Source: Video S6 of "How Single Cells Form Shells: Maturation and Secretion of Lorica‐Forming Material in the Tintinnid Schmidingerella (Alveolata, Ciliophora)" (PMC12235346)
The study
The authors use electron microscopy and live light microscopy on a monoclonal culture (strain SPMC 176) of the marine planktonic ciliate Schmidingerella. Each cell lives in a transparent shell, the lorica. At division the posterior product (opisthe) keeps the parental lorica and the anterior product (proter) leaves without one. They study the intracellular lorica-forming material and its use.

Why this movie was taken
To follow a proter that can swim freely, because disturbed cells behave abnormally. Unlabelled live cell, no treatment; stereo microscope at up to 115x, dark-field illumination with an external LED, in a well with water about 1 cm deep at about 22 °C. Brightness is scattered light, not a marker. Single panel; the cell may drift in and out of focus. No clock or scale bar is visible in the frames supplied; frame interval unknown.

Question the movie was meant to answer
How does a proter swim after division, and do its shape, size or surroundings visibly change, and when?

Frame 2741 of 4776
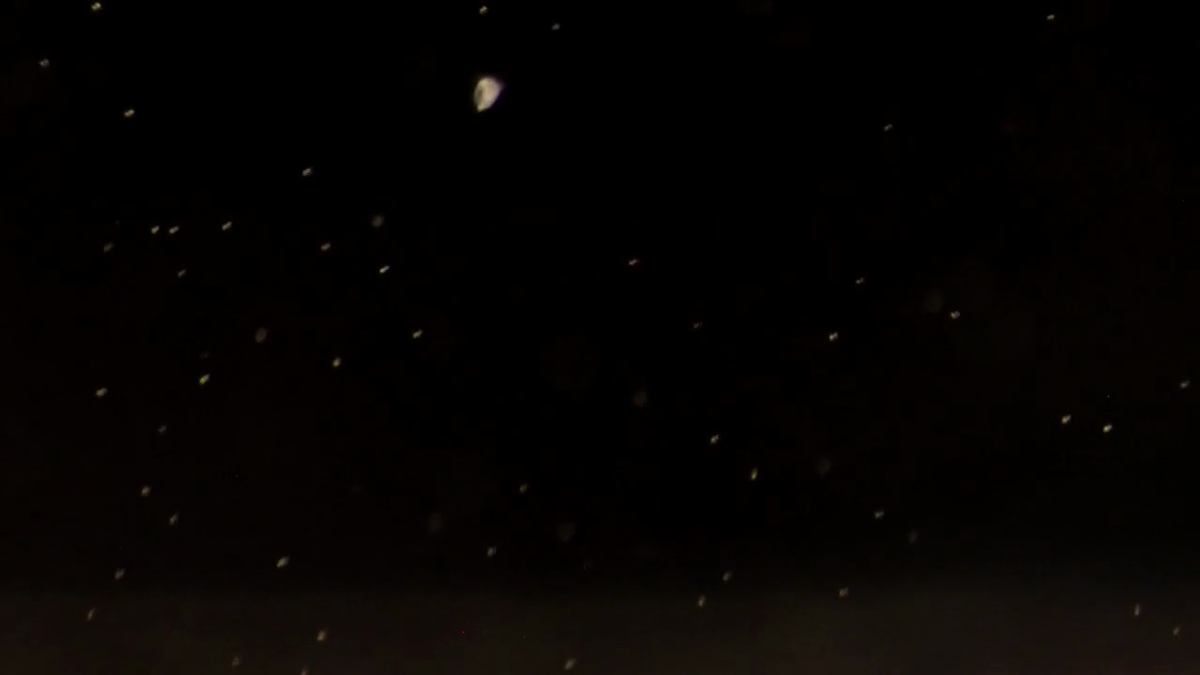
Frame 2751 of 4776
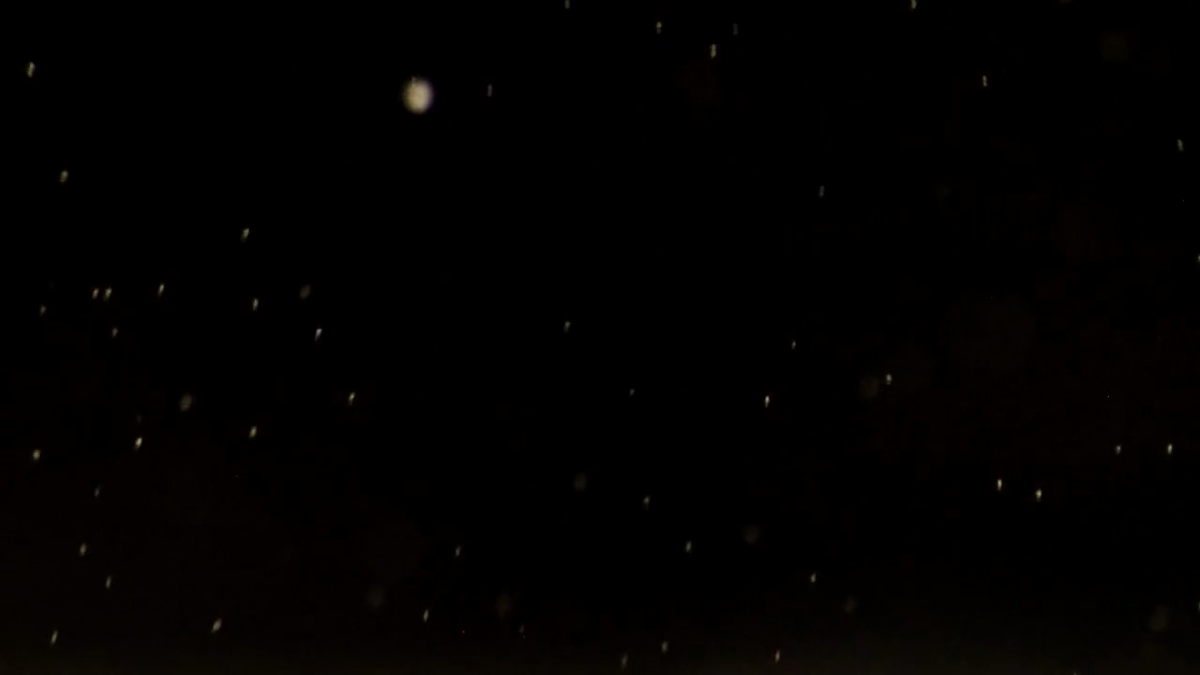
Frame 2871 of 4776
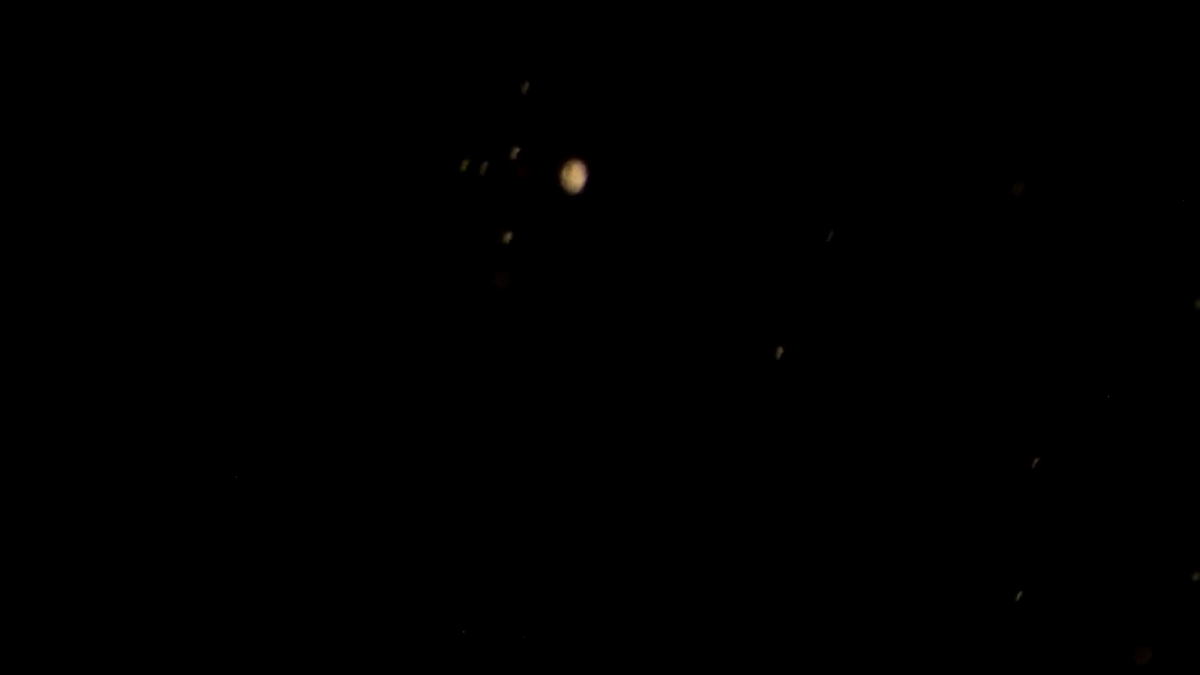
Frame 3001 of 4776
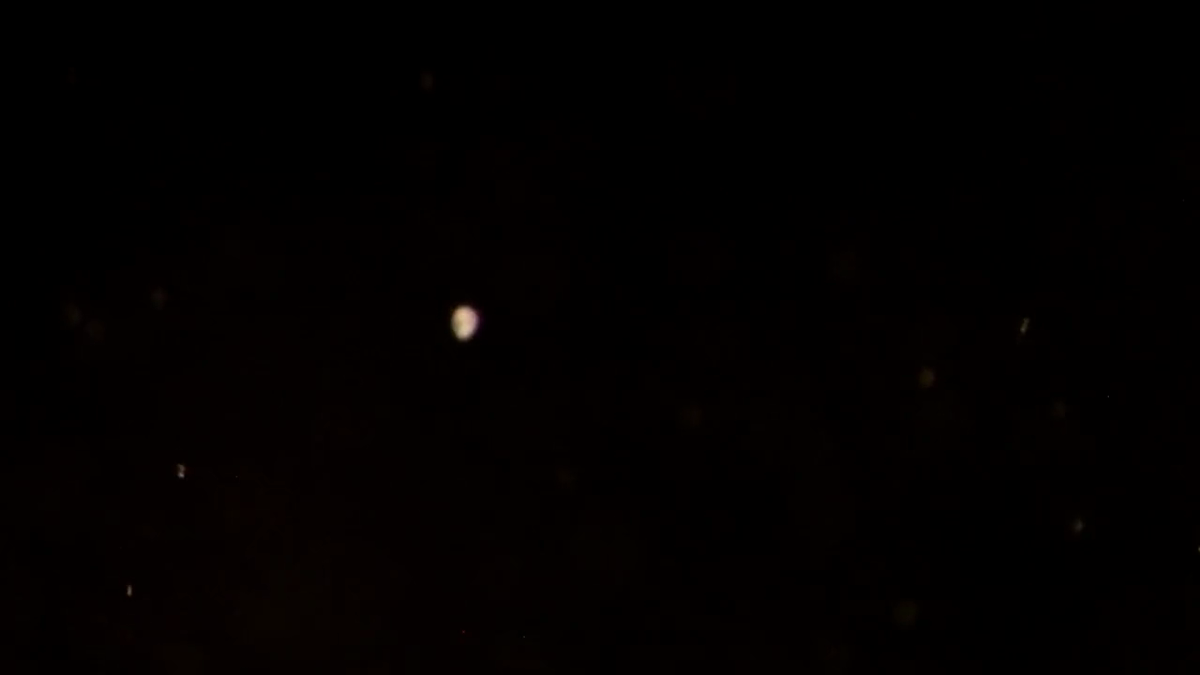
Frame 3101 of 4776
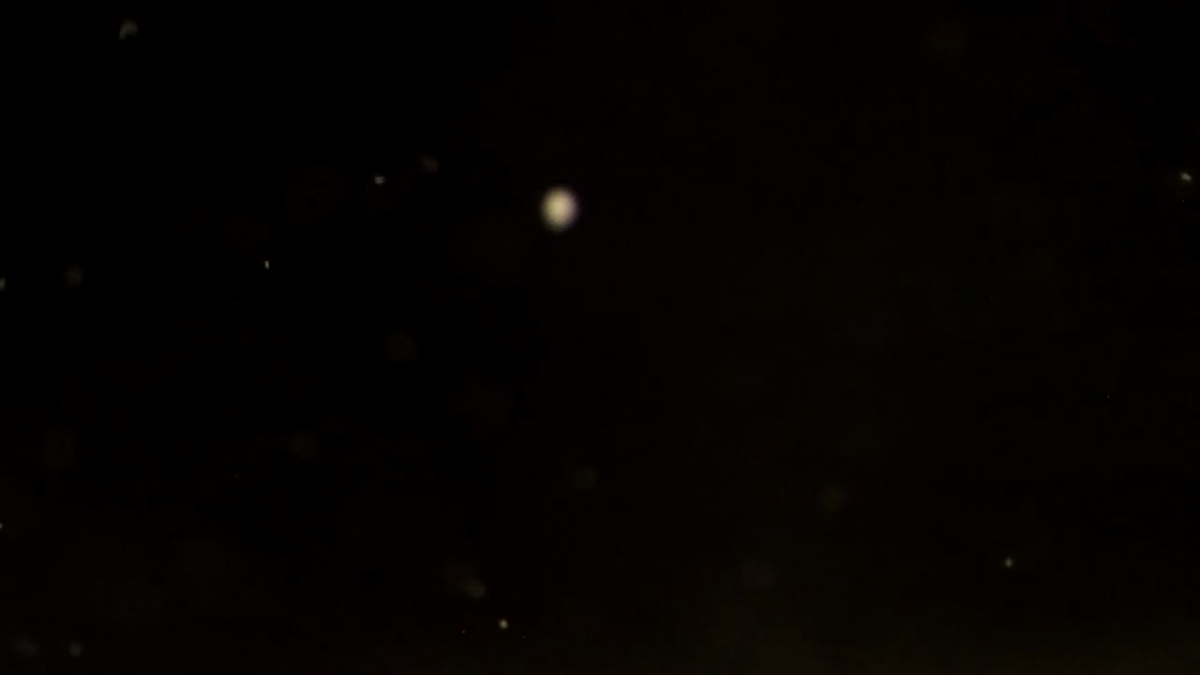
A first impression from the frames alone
Bright, pointed outline with a dark gap beside the cell: a probable new, short, close-fitting lorica on a swimming proter. Frames show a thin bright line closing a dark oval gap along one flank and meeting the sharp rear. It recurs in three separate shots and turns with the cell. From established knowledge, a transparent lorica wall can scatter light as a bright line with dark water between wall and cell. Inference: the proter already carries a shell while swimming freely. The gap is clear on only one flank, so the cell may lie off-centre in the shell. A groove, a surface fold or a large vacuole could look similar.

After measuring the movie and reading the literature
A swimming daughter cell already wears its shell
After division, the naked daughter of this shelled plankton cell soon shows, while swimming, a thin bright outline with a dark gap along one side, which its authors themselves filmed, pictured and described as the new shell.

Two limits come first. The pixels do not show a wall all the way round: none of the 36 frames in which the gap is detected has it on both flanks, whereas the finished shell in Video S1 has it on both in 88 of 90 views. And only one movie shows building, cut into many clips by fades, so the counts are of frames, perhaps of a single cell.

Schmidingerella divides inside a transparent shell. The rear daughter keeps it; the front daughter, the proter, leaves naked and builds another. The first reader saw a swimming proter with a thin bright outline, a dark gap along one flank and a sharp rear, and guessed a new, close-fitting shell.

The observation is real. Enlarged crops show the line, gap and point at most of the named frames and in many other clips, though 3529-3569 are marginal. A detector for rim, gap and body on one flank fires in 0 of 63 early side views and in 36 of 181 after frame 1500, in 20 runs. Part of that rise is scale: the picture grows by about a quarter after a fade near frame 1010, and shrinking late frames leaves 15 of 180 (p = 0.014). The finished shell is found in 89 of 90 views. A just-released proter in S1 scores 0 of 69, but that is a weak control, since its sister, which certainly has a shell, scores only 3 of 38 in the same bright, often blurred clips.

The interpretation is the authors' own. The title card says 'lorica formation'. Their text describes the pointed process appearing first, the wall becoming discernible as the cell turns asymmetric, and the cell then shrinking and detaching from a shell about two-thirds of its final length. Figure 10B-I shows these steps over 534 s with reference to this movie, and the supplement caption repeats them.

The serious rival concerns the gap. Secretion leaves a ventral furrow at this stage (Figures 8, 11, S11A), and a one-sided gap is what a furrow would give. It may contribute, but alone it does not account for a line running outside the gap to a rear process. That the outline and point are shell is well supported, mainly by the paper; that the dark space is water is inferred; its cause is untested here.

Nothing established is left as new. Whether detachment starts on the secreting side is an open question this movie cannot answer. The finding is genuine but is the source paper's reported result.

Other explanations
1. Ventral furrow or cavity left by secretion (Fig 8, Fig S11A), within or beside the new wall. For: one-sided in all 36 hits, arises at the same stage (Fig 11). Against: in the clearest crops the line runs outside the gap to the rear process; 1937 shows a rim round much of the body by eye, though the detector does not score both sides. About 0.35 as contributor to the gap, 0.08 as explanation with no wall.
2. Refractile strip of unreleased material beside darker cytoplasm (Fig 10A). Against: the strip is an early feature, yet early views give 0/63 hits; weakened by the early clips being smaller. About 0.02.
3. Focus, compression, overexposure or scale artefact. Against: gap persists in adjacent sharp frames and the finished-lorica control works at 0.4 scale. For: scale and exposure change detection. About 0.01 for the whole effect; certain as a modifier of counts.
4. Large vacuole: not excluded by pixels, no positive evidence; about 0.01.

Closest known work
PMC12235346, opened: the source; same movie, same feature, same interpretation. Left as new: nothing established.
PMC11853588, opened (passages): same genus, division stages and material volumes; the passages read do not show a free proter with a new wall.
Laval-Peuto 1981, not opened (cited in the source): Favella, first phase within minutes.

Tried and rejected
Enclosed-basin index and any-valley profile: the first insensitive in S6, the second fooled by the concave oral end (28/86 before frame 1500). The Fisher value printed in a check included title frames and is replaced by a check. S1 fresh proter as a clean negative: rejected, because the loricate opisthe scores only 3/38 in the same clips. Two-sided rim test: negative in S6, 0/36. Whether the gap follows the cell's roll: not resolved. S2 and S3 (attached very late dividers, interference contrast) not opened.

